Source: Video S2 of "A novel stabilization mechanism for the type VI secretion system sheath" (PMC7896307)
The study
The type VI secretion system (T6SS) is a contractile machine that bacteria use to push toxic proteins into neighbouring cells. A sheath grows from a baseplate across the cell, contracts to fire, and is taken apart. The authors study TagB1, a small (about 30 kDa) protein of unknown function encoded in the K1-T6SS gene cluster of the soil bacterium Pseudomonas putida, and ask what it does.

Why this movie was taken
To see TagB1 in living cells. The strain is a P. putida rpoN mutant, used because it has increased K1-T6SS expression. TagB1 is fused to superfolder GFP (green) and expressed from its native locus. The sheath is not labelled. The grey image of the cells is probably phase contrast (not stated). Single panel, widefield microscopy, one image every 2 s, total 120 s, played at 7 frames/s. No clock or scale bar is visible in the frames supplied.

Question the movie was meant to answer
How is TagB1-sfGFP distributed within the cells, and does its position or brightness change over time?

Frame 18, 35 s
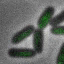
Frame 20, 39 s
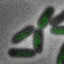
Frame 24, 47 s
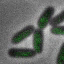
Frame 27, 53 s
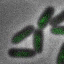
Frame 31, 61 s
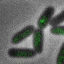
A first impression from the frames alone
Whole TagB1 clusters leave abruptly and return to the same cell's soluble pool. Frames: three clusters in two cells stay bright and in place, then vanish within one or two 2 s intervals while diffuse signal rises in the same cell. Inference: the protein is dispersed rather than bleached, defocused or mostly exported, and the site loses its affinity all at once. Established elsewhere: sheath contraction is nearly instantaneous, while ClpV disassembly takes tens of seconds. The abrupt loss therefore fits firing, or an unlatching step just before it. This would make TagB1 a reusable part that does not wait for sheath recycling. The sheath is unlabelled, so firing itself is not seen.

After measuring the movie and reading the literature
TagB1 clusters disperse when the weapon fires
In 3 of 3 losses seen in two cells, a bright cluster of the protein TagB1 vanished within about 2-4 seconds while the rest of the same cell became greener, which the source paper already explains as the cluster being dispersed when the bacterial weapon fires.

TagB1 is a small protein that collects at the base of the type VI secretion machine while its sheath grows. The first reader saw whole clusters vanish and thought the protein went back into the same cell. Some limits come first: this movie has no sheath label, so firing is seen in none of its three events; images 2 s apart cannot say whether release precedes contraction; and the compressed, clipped green channel cannot give a true balance of protein.

Within these limits the observation holds in 3 of 3 losses in two cells. Clusters A and C collapse in one interval, from 197 to 33 and from 124 to 24; B takes about two. In all three the rest of the same cell brightens at that moment, by 0.76, 0.57 and 0.56 of the visible loss with 2-frame averages, among the largest steps in each trace.

Full return is not shown. Longer windows lower the ratio to 0.45 for A and about 0.35 for C, and whole-cell green falls by 15-26% at 2 frames. A clipped-noise model predicts only 0.45-0.67 even if nothing left the cell, so the short-window values fit full return, but C's longer windows fall below it. Partial export therefore stays open. Not every other cell was level: cell 1 fell 13-28% as C was lost.

The source paper already has the main result. It plots 20 abrupt losses, says they coincide with contraction, and shows one timed two-colour event: TagB1 bright at 56 s, almost gone at 58 s, sheath still visible at 66 s. Its model figure draws TagB pieces falling away into the cell at contraction, and the Discussion says the multimer is dispersed. Fig. S8 shows diffuse green after two losses in one cell; Fig. S4B and S7B show no clear diffuse rise, though dim signal may be hidden. The nearest outside case opened is baseplate TssA1 of P. aeruginosa, which disappears after contraction or stays.

What is inferred, here and in the first reading, is that the same molecules are reused and that the site loses its affinity all at once. A side observation, the touching cell 3 brightening as cell 1 dimmed after A, happened in 1 of 2 losses in cell 1 and has ordinary alternatives.

Verdict: observation confirmed; interpretation partly supported; already in the source paper.

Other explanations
Release just before contraction, as the trigger: about 0.25, as a refinement compatible with the above; cannot be ordered at 2 s.
Partial export: about 0.12 for a substantial share. For: visible green falls, most at C. Against: same-cell rise in 3 of 3; clipping alone predicts similar 2-frame deficits.
Bleaching as cause of loss: under 0.02; one-to-two-frame loss with a diffuse gain, new clusters later. It may add to slow declines afterwards.
Focus or stage jump: under 0.03; grey cells do not shift and other cells do not lose signal together at A or B. At C cell 1 also falls 13-28%, a point against a perfectly steady field, but cluster C falls about 80%.
Encoding artefact: under 0.05 for the loss; substantial for exact diffuse amounts.

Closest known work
PMC7896307 (source; opened): the same events, contraction timing and dispersal drawing; only a per-cell balance is missing. 
PMC6745524 (opened, passages): nearest outside case; P. aeruginosa TssA1 at the baseplate disappears after contraction or stays for another round; different protein. 
PMC6657622 (opened, passages): TssK foci recycle, disassembly slow (61 s average). 
PMC5797969 (opened, passages): baseplate components likely reused. 
Left as new: only rough gained/lost ratios for 3 events in clipped video, too weak to count as a finding.

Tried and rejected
Near-complete return from single-frame sums (A 0.92): rejected because longer windows give 0.45 and 0.34-0.35 for A and C. 
Whole-cell sum as proof against export: rejected for clipping, saturation and bleach correction. 
My earlier statement that other cells stay level: corrected, cell 1 falls at C. 
Transfer between cells 1 and 3: rho -0.54 over frames 9-60 weakens to -0.19 after frame 18, no repeat at B; the phase gap 1-3 (peak 72) is no shallower than 3-4 (74). 
Automatic segmentation merged cells, so hand-drawn polygons were used.

